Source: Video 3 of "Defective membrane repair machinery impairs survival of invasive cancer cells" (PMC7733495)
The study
The authors culture MDA-MB-231 cells, an invasive human breast cancer line, on collagen I fibrils, follow them by live microscopy, and test how their plasma membrane copes with mechanical stress and what annexin proteins do in this.

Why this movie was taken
It is listed as following a cell on collagen I before the same field was fixed and stained with a membrane dye. The cells are listed as unmodified MDA-MB-231. It is transmitted light (phase contrast according to the paper), greyscale, single panel, with no fluorescent marker. The glass is coated with gelatin, glutaraldehyde and collagen I. The dishes have a square-patterned coverslip for finding cells again; the lines in the frames may be this pattern, but no label says so. Stated field width 360 µm. The methods give 2 h at 1 min intervals, but this file has only 13 frames and no clock, so its timing is unknown. The identification rests on caption and file order; the frames alone do not confirm it.

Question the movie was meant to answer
How do the position and shape of cells on collagen I change over the recording, and what path, if any, does a cell take?

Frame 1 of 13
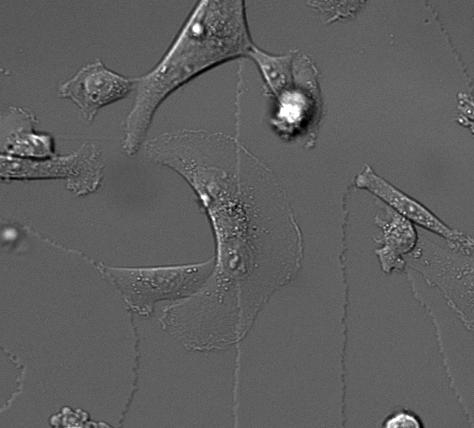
These MDA-MB-231 breast cancer cells have adhered and spread on collagen I, each in its own shape, as expected of a mesenchymal line whose cells hold one another only loosely. In such cells, integrins grip collagen, actin polymerization pushes out a thin lamellipodium, and actomyosin contraction pulls in the rear. This cycle can carry the cell forward, but it also loads the plasma membrane where it adheres, and the study asks how the membrane and its annexins cope with that stress. Nothing here reports annexins or membrane damage; contrast comes from thickness and refractive index.

The large central cell already looks polarized: it spreads a broad, thin, ruffle-edged lamella on its convex side, while granules sit near a smooth, concave edge that is probably under tension. A nucleus-like body lies on either side of the granules, so the cell may be binucleate. Its polarity predicts travel toward the lamella, though one frame cannot show it. A smaller neighbour with its own ruffled margin abuts the concave side. Nearby cells are stretched between attachment points or spindle-shaped, and a few are rounded and refractile or lobed, either dividing, poorly attached or dying.

Thin, wavy lines, straight or curved, run between and beneath cells. The same group's other movies on this kind of dish show such wavy edges outlining straight bars and rounded characters etched in the coverslip, so these are most likely the locating pattern, not collagen fibrils or cell tracks.

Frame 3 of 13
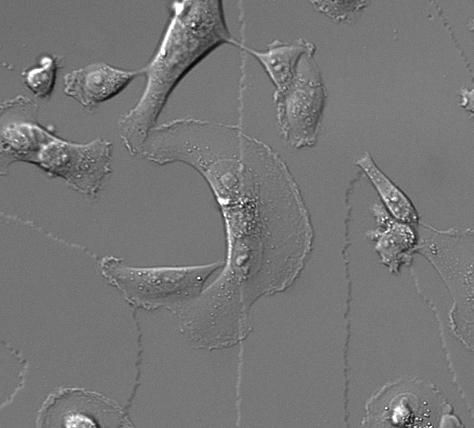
The central cell is moving toward its convex side, as its polarity predicted. Relative to the fixed lines, its ruffled front advances and its concave rear follows by a similar 6 µm or so, so it largely translocates rather than just spreads. Actin-driven protrusion and actomyosin pulling on the rear probably act together. The front is not uniform: between the main lamella and the trailing lower lobe the margin has retracted into a notch. The two nucleus-like bodies still flank the granules inside one outline and travel with them. A dark gap opens between the concave edge and the abutting neighbour, which confirms two separate cells there.

The large polygonal cell draws away from its neighbour, stretching their link into a thin tether. With the bright rounded body that covered it gone, this neighbour proves to be two closely apposed cells with separate outlines. The right-hand spindle cell pulls in one end. At the lower margin a rounded cell and a lobed cell both spread broad lamellae, which argues against death; they may be post-mitotic or newly attaching. The straight line stays put as the polygonal cell uncovers more of it, as a feature of the glass should.

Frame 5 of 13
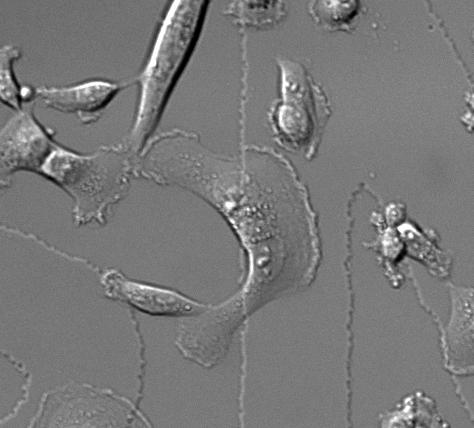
The central cell has shifted from protrusion to rear retraction. Corrected for field drift against the fixed lines, its concave rear, granules and lower nucleus-like body advance roughly 13 µm while the convex front gains only a few, so the lamella between them narrows. Actomyosin probably pulls the body forward while the front stalls. Its two arms stay anchored, and the upper margin has caved into a notch, so adhesion is evidently uneven. The small cell abutting the concave side peels away from it by the first step and shortens into a spindle, leaving only its tapered end touching the lower lobe.

Other cells retract too. The polygonal cell contracts into a thick spindle and its tether to the right-hand pair is gone by the first step; whether it snapped or withdrew cannot be told. The left-hand pair extends a ruffling lamella until it touches this spindle and the central cell's arm.

Of the two lower-margin cells, the left keeps spreading, but the right has rounded and blebbed, so death is possible again. The right-hand spindle cell loses its upper attachment and collapses against its lobed neighbour. The angled line it uncovers stays fixed and resembles a corner of the etched coverslip pattern.

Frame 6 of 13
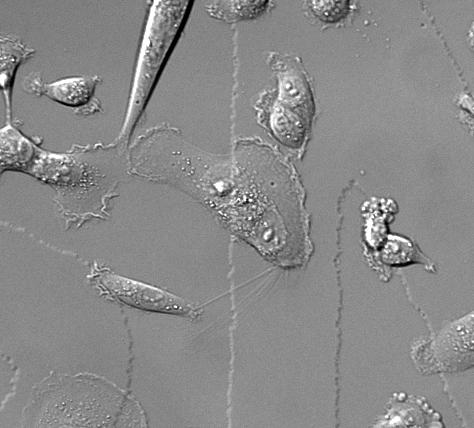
The central cell has released its lower lobe, completing on that side the rear retraction begun earlier. Its lower end now lies roughly 90 µm from the lobe's former tip, while the convex front barely advances after drift correction. Actomyosin tension probably overcame adhesion there. Fine fibres fan from the new lower end toward the vacated ground, as expected of retraction fibres: thin membrane strands still anchored by integrins. They may concentrate membrane stress, though no damage is visible, and sharper focus may help reveal them. A thicker strand joins the neighbouring spindle cell, probably a remnant of their contact.

The concave margin has relaxed into a straighter edge, consistent with losing one anchor. Two nucleus-like bodies sit in one outline with no visible boundary, favouring a binucleate cell. The upper arm keeps its contact with the left-hand lamella and the contracted polygonal cell.

The small cell left of that polygonal cell loses its links at both ends and shortens into a compact body, still ruffling.

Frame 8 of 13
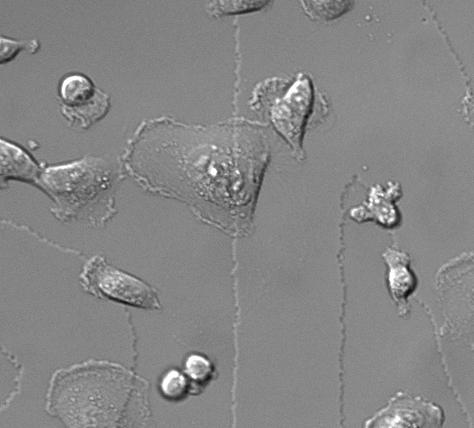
The central cell has reversed its polarity. Its convex front, stalled since the earlier rear retraction, gives way: the lower end pulls up into a blunt corner first, then that corner withdraws, leaving a smooth, straight, probably tense edge 20-40 µm behind the old front. Meanwhile the former rear spreads as a ruffled margin by roughly 10 µm, and the upper notch fills in. The granules and lower nucleus-like body shift toward the arm, the latter by about 45 µm, so the path turns back rather than continuing. Actomyosin contraction has probably moved to the old front and actin assembly to the old rear.

Neighbours may have contributed. The contracted polygonal cell lets go of the arm and leaves the field by the first step, freeing the margin that now ruffles. The upper-right pair touches the old front, but much of the collapse lies away from it. Neither is shown to be the trigger.

The retraction fibres fade, and the strand to the spindle cell is gone by the first step. The small ruffling cell near the arm rounds up. The blebbing right-hand pair stretches end to end, then separates. The lower-right cell flattens with fewer blebs, weakening my suggestion of death. Two touching rounded cells appear near the released lobe's old tip, probably from the medium.

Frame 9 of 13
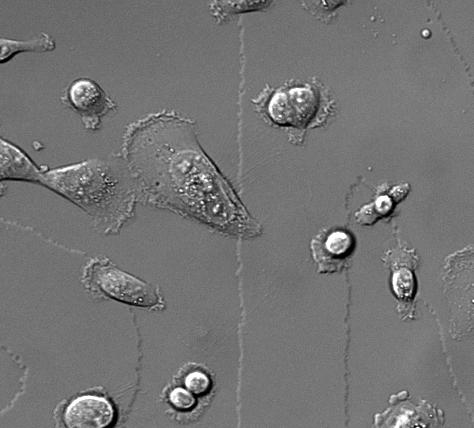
The central cell continues its reversal and now has a clearer front and tail. Its upper corner lets go and retreats roughly 60 µm after drift correction, leaving a straight, probably tense edge. Fine fibres fan over the vacated ground, as expected of retraction fibres still anchored to collagen. The lower tip stays attached as a tail, creeping outward a few micrometres. The opposite ruffled margin advances only about 5 µm, so contraction again outpaces protrusion. The two nucleus-like bodies swing into line with the new long axis, probably drawn along by the cytoskeleton.

The upper-right pair, no longer touching it, also pulls in and rounds into two apposed lobes with a ruffled skirt. Two outlines were already separate here early in the recording, so two rounding cells explain this better than a division now. Contact with the left-hand lamella persists without visible recoil, so contact alone does not explain the retreat.

The flat lower-left cell rounds up, trailing fibres, possibly for mitosis. The paired round cells spread thin skirts, supporting attachment, and another round, ruffling cell appears, probably newly settled.

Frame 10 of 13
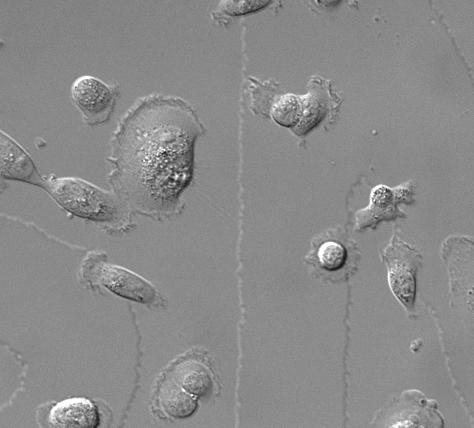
The central cell has released its tail, completing the reversal. After drift correction, its former tip withdraws roughly 55-60 µm while the ruffled margin on the opposite side gains only about 10 µm, so this step mostly recovers a stretched rear. Actomyosin tension probably overcame the tail's remaining integrin anchors. Fine fibres fan from the new rear toward the vacated tip, as expected of retraction fibres, though no membrane damage is visible. The cell is now a compact fan, with a broad lamella ahead of a granular body and a short, smooth rear. Its nucleus-like bodies are no longer distinct, probably because the cell body has thickened. The long line runs unbroken where the tail lay, as a feature of the glass should.

The two upper-right cells respread lamellae in opposite directions while their bodies stay pressed together, with a clear boundary between them. The paired round cells flatten within a shared skirt, joined at a narrow waist. They resemble sister cells, but no division was seen; they were already two when they arrived. The right-hand spindle cell polarizes, narrowing its lower end into a tail as its upper lamella widens.

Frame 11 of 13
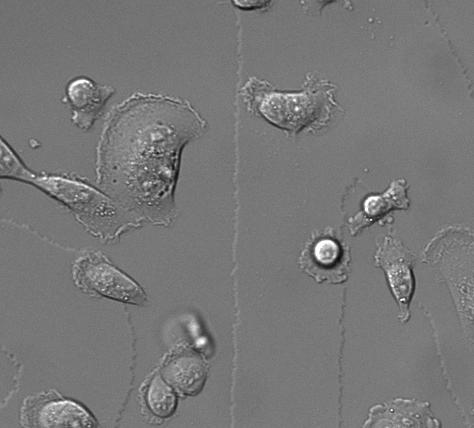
The central cell now advances smoothly. After drift correction, its ruffled front and the middle of its rear each move roughly 7 µm the same way, so protrusion and retraction are balanced after the abrupt tail release. The rear draws inward while its upper corner holds and even extends slightly, recreating a concave, smooth edge. Actomyosin tension between two anchored ends probably produces this arc. The retraction fibres are no longer evident, so the strands have detached, withdrawn or become too faint to see. The left-hand lamella spreads beside the cell's lower edge without stopping it.

The two upper-right cells flatten together into one crescent outline with ruffles at both ends. The boundary between them is now hard to see, but the opposed ruffles still suggest two cells, each pulling its own way, rather than a single binucleate cell; fusion is not excluded. The lower pair shows two clear outlines. The lower-left cell respreads a lamella without visible division, weakening mitosis, while the lower-right cell's ruffled margin further argues against death. The large right-edge cell advances about 10 µm.

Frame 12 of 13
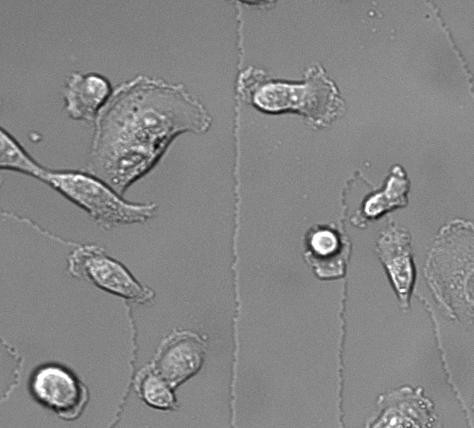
The central cell again moves by releasing its rear. Corrected for drift, its lower end withdraws roughly 35-40 µm, while the ruffled front gains only 5-8 µm, so the balance seen last time was brief. The upper corner stays attached and extends slightly, so actomyosin tension probably pulls the freed rear into its new slanting edge. Two nucleus-like bodies are distinct again along that edge, supporting a binucleate cell.

The left-hand cell narrows and sends a ruffled tip along the released end into vacated ground, although overlap may have hidden part of it before. The small rounded cell now abuts the central cell's front and ruffles on its far side. This fits contact-induced repolarization, but the central cell does not visibly recoil.

One round cell's even skirt becomes a one-sided lamella, an early polarization. The lower pair draws slightly apart but stays joined at a narrow waist. The lower-left cell rounds up again, so mitosis is possible, but its earlier respreading makes reversible detachment equally plausible.

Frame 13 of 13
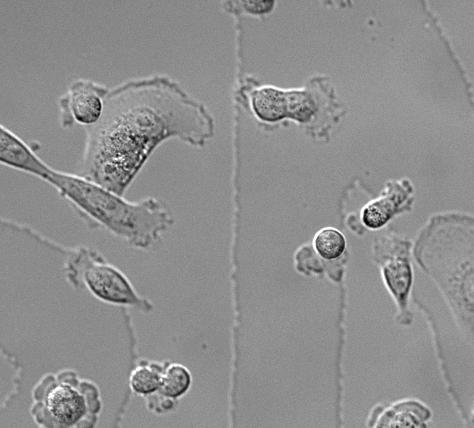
The central cell ends the recording still migrating along its reversed path, with front and rear moving together again. After drift correction, the lamella gains roughly 4-10 µm along its margin, while the concave rear follows by about 5 µm and the upper corner stays spread. Actin assembly and actomyosin tension are probably in step again. The change in focus inverts edge contrast, so its sharper granules need not mean stress.

The left-hand cell broadens its narrow tip into a ruffled fan, advancing about 13 µm onto ground the central cell vacated. The small abutting cell's body shifts along the central cell's front without stopping it.

The lower pair compacts into two apposed spheres with lobes, so its spreading was reversible. The lower-left cell puts out rounded lobes all round, either blebs or uneven respreading, with no division visible. The cleft between the two upper-right cells shows again, which supports two apposed cells all along, though their history cannot say whether they are sisters.

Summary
MDA-MB-231 cells on collagen I move by coupling lamellipodial protrusion, known to be actin-driven, to rear retraction, probably by actomyosin working against integrin anchors. No molecule was labelled here. Timing is known only by frame. In frames 1-5 the central cell, a broad crescent, moved toward its convex lamella, but its front stalled while its rear followed. By frame 6 one lobe had released, and by frame 8 the old front had collapsed and the old rear was ruffling forward. Further releases of the upper corner (frame 9), the tail (frame 10) and the lower end (frame 12) alternated with smoother advance (frames 11 and 13). Fine fibres marked vacated ground in frames 6, 9 and 10, probably retraction fibres, which are membrane extensions anchored by integrins (PMC10920918). The cell ended as an asymmetric fan covering less than half its starting area. Neighbours elongated, polarized, rounded or respread, and a large polygonal cell contracted and left by frame 7. The fixed wavy lines are most likely the etched coverslip pattern. Annexin activity and membrane damage cannot be judged from this movie.

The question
The movie answers this partly. The central cell takes a clear path: its body moves roughly 15-20 µm toward its convex side (frames 1-5), reverses (frames 6-8), then travels about 95-100 µm largely the other way by frame 13, ending roughly 90-105 µm from its start. These are drift-corrected estimates from hand-drawn outlines and the nuclear bodies. Its shape changes from crescent to tapered cell (frame 9) to fan (frames 11-13), with abrupt rear releases between smoother advances, while its spread area falls from about 10,000 to under 5,000 µm². Other cells change shape strongly but mostly move less or leave the field. Speed cannot be given without timing, and one well-followed cell cannot establish typical behaviour, an effect of collagen or membrane stress.

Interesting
The central cell reversed after its front stalled and one lobe released (frames 5-8). Losing an anchor may let contractility and protrusion swap ends; in Dictyostelium moving from a repellent, myosin-driven rear retraction comes first and front protrusion follows (PMC5863766). A neighbour also let go of its arm between frames 6 and 7, just as the arm's margin began to ruffle more widely. The reversal is certain; the cause is a guess. Cutting the lobe's adhesion or the neighbour's contact by laser while imaging myosin and actin reporters would separate these.

Several cells rounded or formed lobes, and at least the lower-left cell had respread between roundings (frames 9, 11 and 13). This could be reversible weakening of adhesion, a switch toward blebbing, mitosis or light stress. I am confident of the shape changes, not their cause. DNA and viability markers, ROCK inhibition and a lower-light control would separate these.

The central cell carries two nucleus-like bodies inside one outline (clear in most frames from 1 to 9 and in 12), yet migrates and reverses. It is probably binucleate, perhaps after failed cytokinesis or fusion, though overlapping cells are not excluded. The upper-right pair is a warning: two cells with separate outlines early on later looked like one bilobed cell. DNA and membrane staining would identify both; tracking many mononucleate and binucleate cells would show whether migration differs.

